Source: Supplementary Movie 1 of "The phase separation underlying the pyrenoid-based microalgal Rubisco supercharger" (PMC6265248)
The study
The authors work with pure proteins in a test tube, without cells. They mix the CO2-fixing enzyme Rubisco with EPYC1, a repeat-containing linker protein of the pyrenoid (the Rubisco-containing compartment of the algal chloroplast), and test how the two behave together.

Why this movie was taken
It is part of the basic description of the two-protein mixture. It contains 15 µM Rubisco purified from the green alga Chlamydomonas reinhardtii and 10 µM EPYC1 made in E. coli, spiked with 0.1 µM EPYC1-GFP. Green (pseudocolour) is epifluorescence and shows where EPYC1-GFP is; grey is differential interference contrast (DIC). The two channels are merged in one panel. The general microscopy method used a ×100 oil objective focused on the coverslip surface. Imaging began 3 min after mixing, with one image every 2 s, played 20x faster than real time. A clock at top left starts at 00:00. Scale bar 20 µm.

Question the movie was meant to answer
What does the mixture look like under the microscope, where is the labelled EPYC1, and what, if anything, changes over time?

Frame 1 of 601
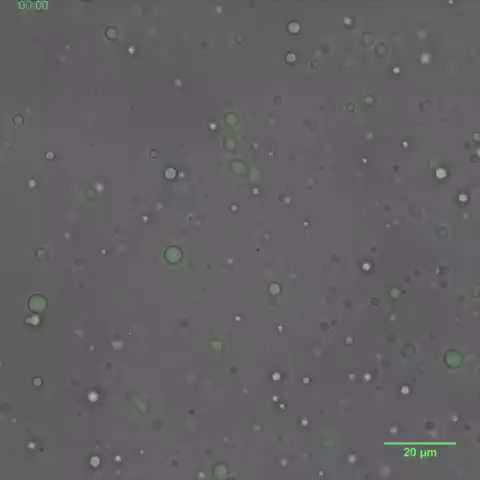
Two purified proteins have already demixed from solution. Three minutes after mixing, the buffer holds many separate round bodies, from about a micrometre or less to roughly 5 µm across. Rubisco is a large enzyme of eight large and eight small subunits, and EPYC1 is a mostly disordered linker with several similar repeats. From other work, the repeats bind sites on the Rubisco small subunits, so each linker can bridge several enzymes and each enzyme can hold several linkers. In the alga, such a network packs Rubisco into the pyrenoid matrix, where concentrated CO2 is supplied. Here there are no membranes, chaperones or energy source, so any assembly must come from the proteins themselves.

EPYC1-GFP, about 1% of the linker, is clearly enriched throughout the largest bodies. The many smaller ones show little signal, probably because they are thin or lie above the focal plane. Rubisco is unlabelled, so its presence inside is inferred.

The smooth, circular outlines suggest surface tension acting on a liquid, but one frame cannot exclude rounded gels. A few labelled bodies are elongated or lined up closely, perhaps merging or simply drifting. The test ahead is whether touching bodies fuse and relax into larger spheres, settle on the glass, or stay stuck as clumps.

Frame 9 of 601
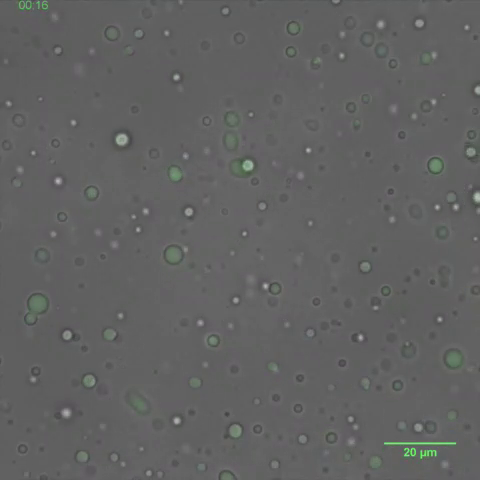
The droplets are sinking onto the coverslip, because a phase packed with Rubisco and linker is denser than the surrounding buffer. Several bodies that were bright and blurred, held above the focal plane, have become sharp, dark-rimmed discs with clear EPYC1-GFP signal, while droplets already on the glass kept nearly the same contrast. This supports the earlier guess that many seemed unlabelled because they were out of focus; 16 s of settling, rather than new recruitment of linker, probably explains most of the gain.

The largest droplets hold their positions, presumably resting on the glass, while smaller ones still drift and arrive. Left of the stacked trio, a sinking droplet reached a settled one by 8 s; by 12 s the two formed one waisted body, and by 16 s a single, slightly egg-shaped one. They fused and are rounding within seconds, as expected of a liquid. The elongated bodies have not rounded up, so they are probably spread or pinned on the glass. Another droplet has come down over the lowest trio member but remains distinct, perhaps still lying above it.

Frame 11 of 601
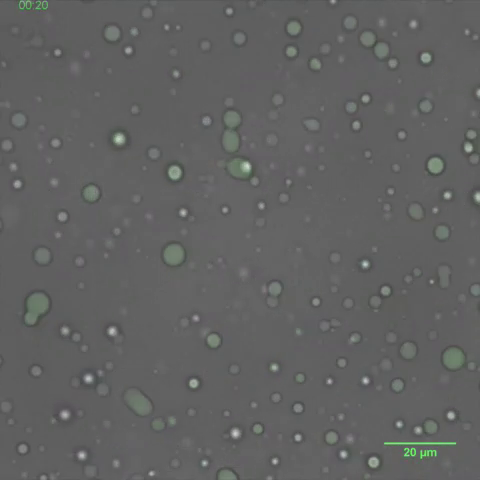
The droplets are behaving as liquids: droplets that touch are pooling their contents and rounding up. The fused, egg-shaped body left of the stacked trio has become circular within 4 s, relaxing under surface tension. At the far left, the large droplet and its small neighbour, previously two discs in contact, now share a waisted outline with EPYC1-GFP signal on both sides, so a neck has probably opened. Such flow would require the Rubisco-EPYC1 bonds to break and re-form quickly, letting the network rearrange.

The upper two trio members now nearly touch but remain distinct, and the elongated bodies have not rounded, consistent with pinning to the glass.

Droplets across the field changed contrast together in these 4 s, including ones that had rested unchanged until now, which points to a focus shift; small changes in apparent size or GFP brightness at this step should not be read as growth.

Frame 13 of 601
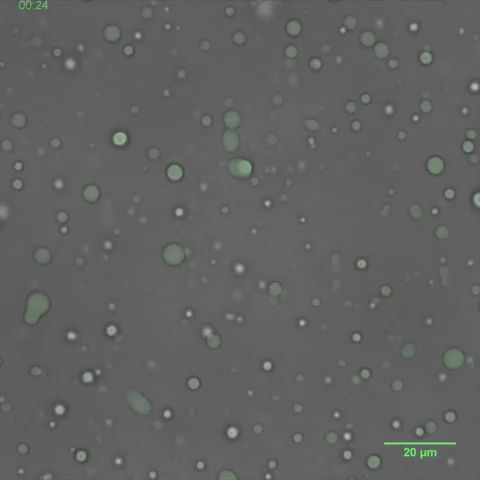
The fusion I inferred at the far left is now clear: the large droplet, about 6-7 µm across, and its smaller neighbour are becoming one body. Within 4 s their narrow waist has filled out into a smooth, pear-like outline with continuous EPYC1-GFP signal. Surface tension is probably driving material into the sharply curved neck, where it removes surface area fastest, while Rubisco-EPYC1 bonds break and re-form. The speed of rounding reports only the ratio of viscosity to surface tension. Even with the very low tensions measured for some other condensates (PMC12289542), water-thin drops this small would round up in milliseconds, so seconds of relaxation suggest a phase much more viscous than water, although drag on the glass may add to the delay.

Contact does not guarantee immediate fusion. The upper trio members stay distinct, and a small droplet beside the mid-sized one below centre overlaps it without merging, perhaps lying above it. The droplet over the lowest trio member now looks sharper but still separate. Surface-bound bodies have dimmed while suspended ones sharpened, suggesting that focus moved slightly off the glass, so these changes need not mean sinking or protein loss.

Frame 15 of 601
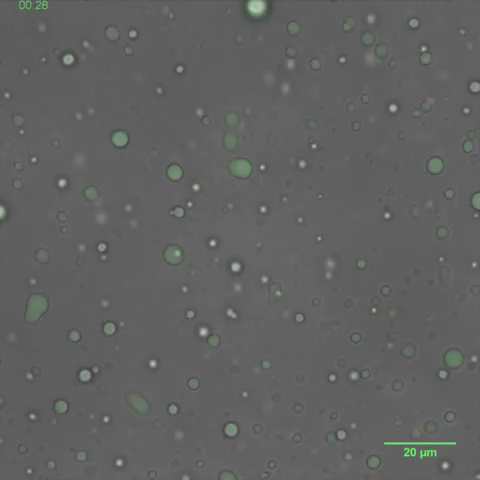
The lowest trio member and the droplet lying over it have apparently fused. Where a distinct disc sat on the elongated body 4 s ago, one smooth, egg-shaped body now carries nearly even EPYC1-GFP signal, tapering on the side away from the newcomer. The two droplets have probably pooled their protein, with the tapered end still pinned to the glass.

The far-left body keeps its pear shape, though its waist is shallower, so rounding slows once the sharp neck has filled and less curvature remains to drive flow. Just right of centre, a round droplet and its faint neighbour now appear as one pale, elongated patch, perhaps merging and spreading on the glass.

The pair below centre now sits side by side, supporting the idea that one lay above the other. A bright spot now lies over the large central droplet, probably a small droplet arriving from beside or above; whether it fuses is open. Focus has shifted again, so the thin-ringed, fainter discs need not be dissolving.

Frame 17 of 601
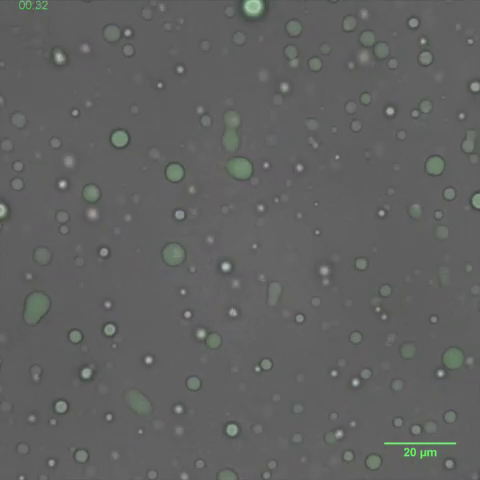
Another pair of droplets has begun to fuse: the upper two trio members, separate until 4 s ago, now form one waisted body with EPYC1-GFP signal running through the neck. A narrow buffer gap had parted their outlines in some focal planes, so they may not have truly touched before. A brighter patch on the upper member is probably another droplet landing there, which could have added the material that closed the gap. Refocusing nearer the glass makes their edges clearer, so the exact moment of joining is uncertain. The egg-shaped body below them stays separate.

The bright spot over the large central droplet has gone, leaving a faint streak, so the small arrival was probably absorbed, although it may have drifted away. Such a small droplet adds too little volume to explain the host's wider outline, which focus or spreading on the glass could produce. At the far right, two neighbours now share a waisted outline, probably another early merger. The far-left pear keeps rounding slowly, while the elongated body at lower left does not, as expected if it is pinned.

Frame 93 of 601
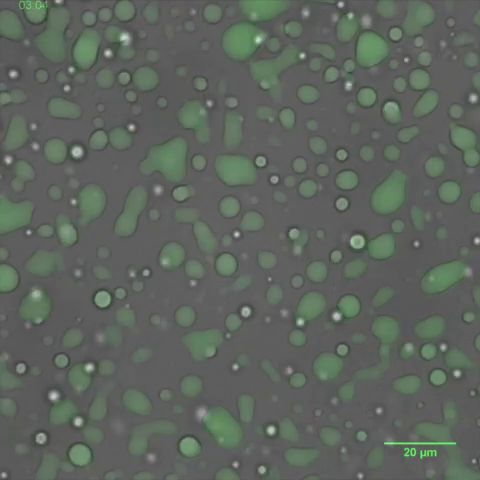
The mixture is sedimenting: Rubisco-EPYC1 droplets rain out of the buffer and build up a fused protein-rich phase on the glass. Labelled bodies have gone from sparse to covering about a fifth to a quarter of the coverslip. Large, bright, blurred droplets near the top edge and right of centre came into focus as sharp discs, then several joined neighbours and became teardrops.

Growth comes mainly from delivery and fusion. The lowest trio member received arrivals and is now a broad body about 11 µm across. The large round droplet left of centre held at about 5.9 µm for roughly a minute, then stepped to about 6.6 µm as a small droplet landed on it, and has changed little since, which argues against rapid uptake of protein from solution.

Fused bodies flow into smooth outlines but often stay irregular. The upper trio pair lost its waist within about 24-32 s, yet remains a bar two minutes later. Adhesion probably pins its edges to the glass, so this need not mean the interior has gelled.

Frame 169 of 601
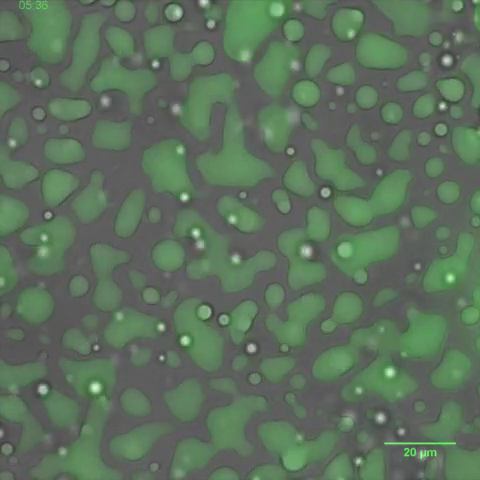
The settled Rubisco-EPYC1 phase is shifting from separate droplets toward a patchy wetting layer, because continued sedimentation brings neighbours into contact faster than adhered bodies can round up. Labelled bodies now cover a little under half the glass, many as branched islands. The long-lived bar from the original trio has joined the broad body below it and an arching neighbour above, leaving a buffer-filled slot between its arms.

The phase still flows. A suspended droplet right of centre sank and merged with its neighbour within about 24 s, and that body is now about 18 µm long after further mergers. A waisted bar left of centre has smoothed into an ellipse. So the irregular outlines probably reflect pinning and frequent new arrivals more than gelling.

An isolated round droplet near the right edge widened only from about 6.2 to 7.0 µm in 2.5 minutes, while fusing bodies multiplied in area. This again favours fusion as the main source of growth, although slow uptake from solution could account for the small rise. The brighter EPYC1-GFP in large islands probably reflects thicker material, since epifluorescence sums through depth, rather than more concentrated linker.

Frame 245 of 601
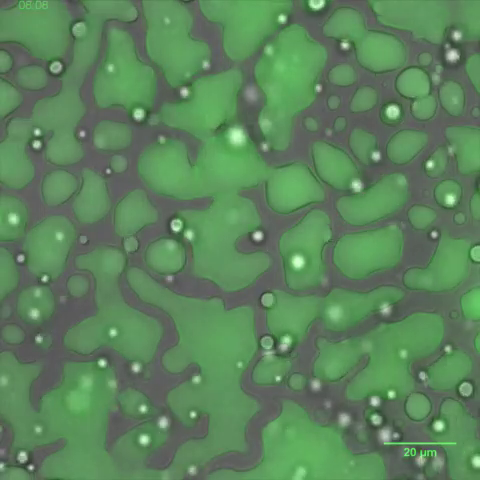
Continued sedimentation is turning the adhered Rubisco-EPYC1 phase into connected sheets, with buffer increasingly confined to channels between them. Labelled material now covers nearly three-fifths of the glass, and the island below centre is over 50 µm long.

Arriving droplets both thicken islands and help bridge them. One about 7 µm wide joined the original trio's broad body within about 26 s, leaving it brighter. That body later joined its left neighbour and then the island below within about 12 s, each time where a small droplet had lain in the narrow gap and merged, so these droplets very probably supplied the first contact. The trio's slot largely closed and its thin right arm disappeared, so pinned edges can still move.

One blurred, bright spot over the broad body has stayed put for about 100 s, perhaps a droplet held up by undrained buffer or a less fluid clump. The isolated round droplet at far left widened only from about 10 to 11 µm, with small droplets seen lying on it, so delivery could explain even this modest growth.

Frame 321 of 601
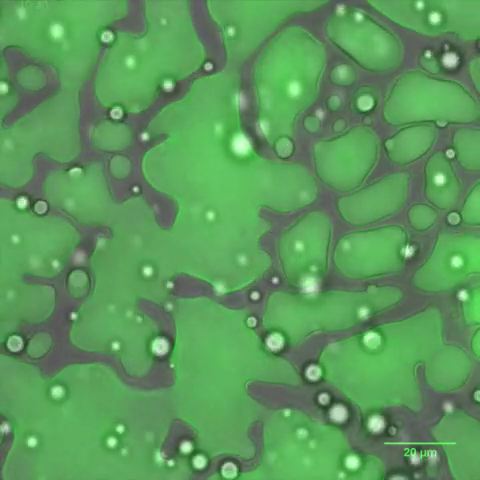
Where islands have linked up, the Rubisco-EPYC1 phase is now the continuous layer and buffer the trapped remainder. Sheets on the left have merged, and labelled material covers roughly 70% of the glass. Near the lower left, a pinched-off buffer hole about 5 µm wide shrank and closed within about 75 s. Surface tension probably pulled its rim inward, showing that wetted edges can still advance even this late.

In the lower-right island, the slot between two lobes filled within about 50 s. A large bright droplet later gave way to a broad glow within about 24 s, probably as it fused from above and spread into the thicker sheet. A neighbour then joined through a neck.

At upper right, tiny droplets persist beside far larger bodies, arguing against visible ripening by protein exchange. The bright spot over the original trio's body has now lasted over four minutes while other arrivals merged, which favours a less fluid clump over slow drainage, although neither is shown.

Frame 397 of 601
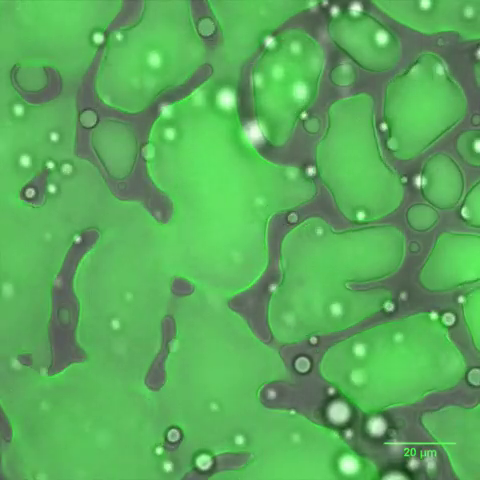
The Rubisco-EPYC1 sheets keep coarsening by fusion, now between large bodies. Right of centre, two bodies joined within about 26 s, and their waisted outline smoothed into a kidney shape over the next 76 s. Their neighbours then fused in turn: the wedge-shaped body joined the long one below it, then the one beside it. This second junction was a visible seam that blended away within 26 s, leaving a buffer slit. A bright suspended droplet had hung over the first gap for about 80 s. As the gap closed it slid sideways, came into focus at about 9 µm wide, and spread into the central sheet instead, so it was not consumed in making the bridge.

On the left, merging sheets have cut the buffer channels into isolated pockets, and the small island in one pocket has joined its rim. The central sheet is brighter after this and other arrivals, probably because it has thickened.

An untouched rounded body at right has barely changed, so fusion remains the main source of growth. The long-lasting bright spot drifted about 5 µm onto the neighbouring channel within about 20 s and has stayed there, still unmerged, for two minutes. Something still keeps it from fusing, whether a less fluid interior or a buffer film beneath it.

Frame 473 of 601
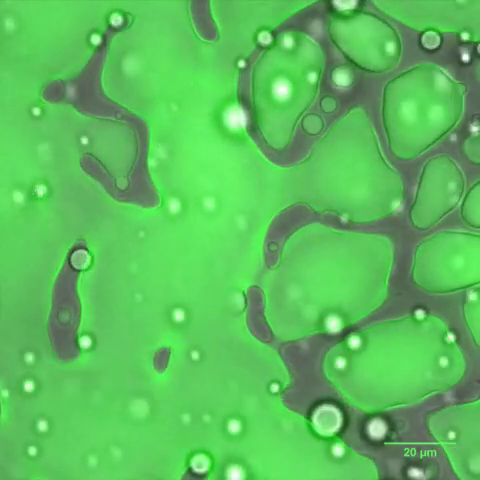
The Rubisco-EPYC1 layer is joining into one continuous liquid film, with surface tension pulling its edges smooth. The central sheet reached toward the kidney-shaped body, where a small droplet lay at the narrow gap, and the two joined within about 26 s. Their neck then widened and the kidney became triangular. The body below also joined the sheet: a droplet about 6 µm wide sank into the channel, touched both rims, and within about 10 s merged with them, becoming the bridge that cut the buffer channel in two. So a delivered droplet can plug the gap between sheets. That body's slit had already opened into a notch and smoothed out within about 75 s, as the rim pulled straight.

At upper left, a slot cut off between merging sheets shrank and closed, its buffer probably displaced upward. At right, two long-separate round neighbours joined within about 24 s, so they had remained fluid.

EPYC1-GFP is brighter on the left and the old sheet boundaries have faded, probably through continued delivery and levelling of the film, though focus could contribute.

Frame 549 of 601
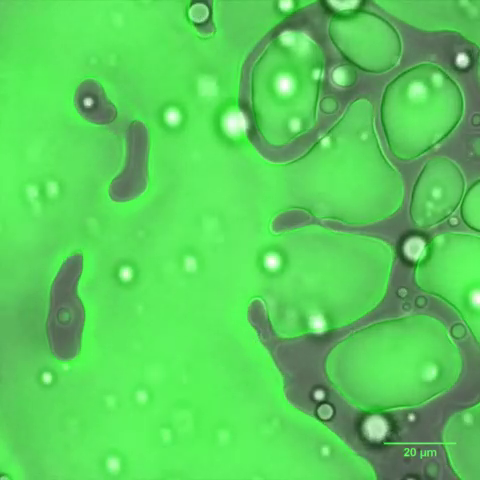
The Rubisco-EPYC1 film is now closing its remaining gaps, with fusion adding protein and surface tension smoothing the rims. At lower left, the smallest buffer hole shrank and vanished within about 50 s. In the branched hole above it, the protein lobe's slot filled and the arms retracted. Droplets then settled at its waist and, within about 26 s, the film bridged it, splitting the hole in two. That droplet probably supplied the bridge.

Delivery is still feeding the rims. The large droplet in the lower channel flattened against the left sheet, then merged within another 26 s, leaving a straighter edge. Droplets landing at the upper tip of the triangular lobe were followed by a longer, rounder tip.

Retreat is uneven: the curved buffer finger in the central sheet shortened, yet the long hole at lower left barely changed over 152 s. Its broader, less curved ends and pinning probably slow it. The tiny droplet inside kept its size, again arguing against visible uptake from solution.

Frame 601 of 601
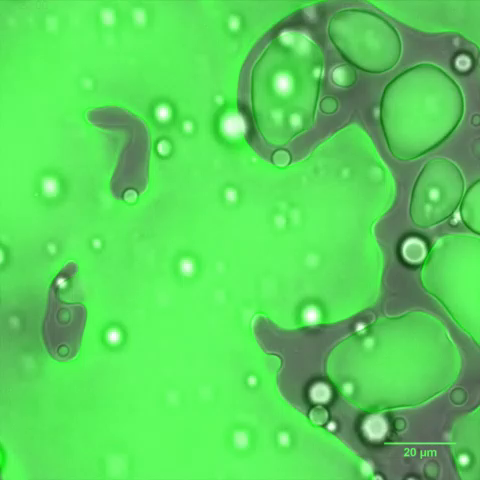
The Rubisco-EPYC1 film is still flowing as a liquid 20 minutes into imaging. The triangular lobe and the one below it zipped together: their buffer finger pinched off within about 18 s, the cut-off pocket, with a droplet inside it, closed within another 34 s, and the remaining cleft shortened quickly, then more slowly, to a shallow notch. Meanwhile the lobe's upper tip drew back about 6 µm, so surface tension can also pull protein off an edge that seemed pinned. The small hole at the top edge closed within about 50 s.

At upper left, the thin bridge thinned and opened, and its two holes rejoined as a hook, while a droplet that had enlarged inside the upper hole merged into the rim. So a bridge of this film can break as well as form. Droplets still add protein in steps, and one about 5 µm wide joined the long hole's rim within about 18 s, leaving a bulge.

Isolated bodies at right kept their size, again favouring fusion over uptake. Sustained fusion and rounding support a viscous liquid, but molecular exchange inside was not measured, and Rubisco's presence remains inferred.

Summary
Rubisco and EPYC1 demix without cells or an energy source. From other work, EPYC1 has five motifs that bind Rubisco's small subunits, and the two proteins together are necessary and sufficient for demixing (PMC9825591), so many weak, reversible bonds can build a dense network that still flows. Separate round droplets were already present at 0:00 on the clock, 3 min after mixing, with EPYC1-GFP enriched inside. Within 30 s, some touching droplets had formed necks, and their waists filled out as surface tension, probably, pulled them together.

Droplets kept sinking onto the glass, where they stuck, spread and fused. By 5:36 irregular islands covered a little under half the surface. By 13:12 sheets enclosed pockets of buffer, and by 20:00 a nearly continuous film filled the left and centre, with separate bodies remaining at right. Some buffer holes closed, some channels were plugged by a droplet that settled in them, and one thin bridge reopened. Growth came mainly from delivery and fusion: isolated bodies changed little, and one droplet stayed near 5.9 µm for a minute, then widened as another landed on it. Late fusion and edge smoothing show that the phase was still fluid, while pinning to glass probably preserved irregular outlines.

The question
The mixture is a suspension of micrometre-sized droplets that settle and coalesce into a wetting film. Labelled EPYC1 concentrates in the droplets and film, and buffer gaps stay much dimmer. The movie answers this clearly: frame 1 shows the droplets, frame 13 fusion and enrichment, frame 169 islands, and frames 397 and 601 the merging film.

It answers only partly what the material is. Fusion and rounding indicate a viscous liquid, but their speed gives only the ratio of viscosity to surface tension, and internal exchange was not measured. Rubisco is unlabelled, so its presence is inferred, and there are no single-protein controls. In the paper's second movie, irregular clumps become smooth droplets after algal small subunit is added, so clumped and liquid states look different in this kind of assay. Demixing itself began before imaging, and brightness partly reflects thickness, focus and, near the end, a display close to its maximum.

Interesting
First, droplets can lie over the film without promptly fusing. One stayed over the same sheet for more than four minutes, then drifted about 5 µm and still did not merge. Another hung over a gap for about 80 s, slid aside, and then spread into the central sheet. Slow buffer drainage, an interfacial barrier or a less fluid droplet could delay joining, although height differences confuse this. I am moderately sure. Side-view confocal imaging, or pressing droplets together with optical tweezers, would separate these causes.

Second, tiny droplets persist beside much larger bodies for minutes. Protein transfer through solution may be slow, perhaps because little free protein remains or the bonds are too sticky. In the alga, a model of EPYC1 without its kinase KEY1 also predicts that sticky EPYC1 hinders ripening (PMC13086578). I am fairly sure that visible ripening is weak, but not why. Measuring the dilute phase, mixing differently labelled droplets and testing phosphorylated EPYC1 would show whether exchange is the limit.

Third, the phase wets the glass, yet its edges sometimes stay pinned and sometimes advance or retreat. EPYC1 adsorbs unusually strongly to coverslips, even treated ones (PMC9825591), which may set these shapes. I am confident of the wetting but not its chemistry here. Well-passivated coverslips and contact-angle measurements would test it, and would show whether wetting matters for pyrenoid membranes.

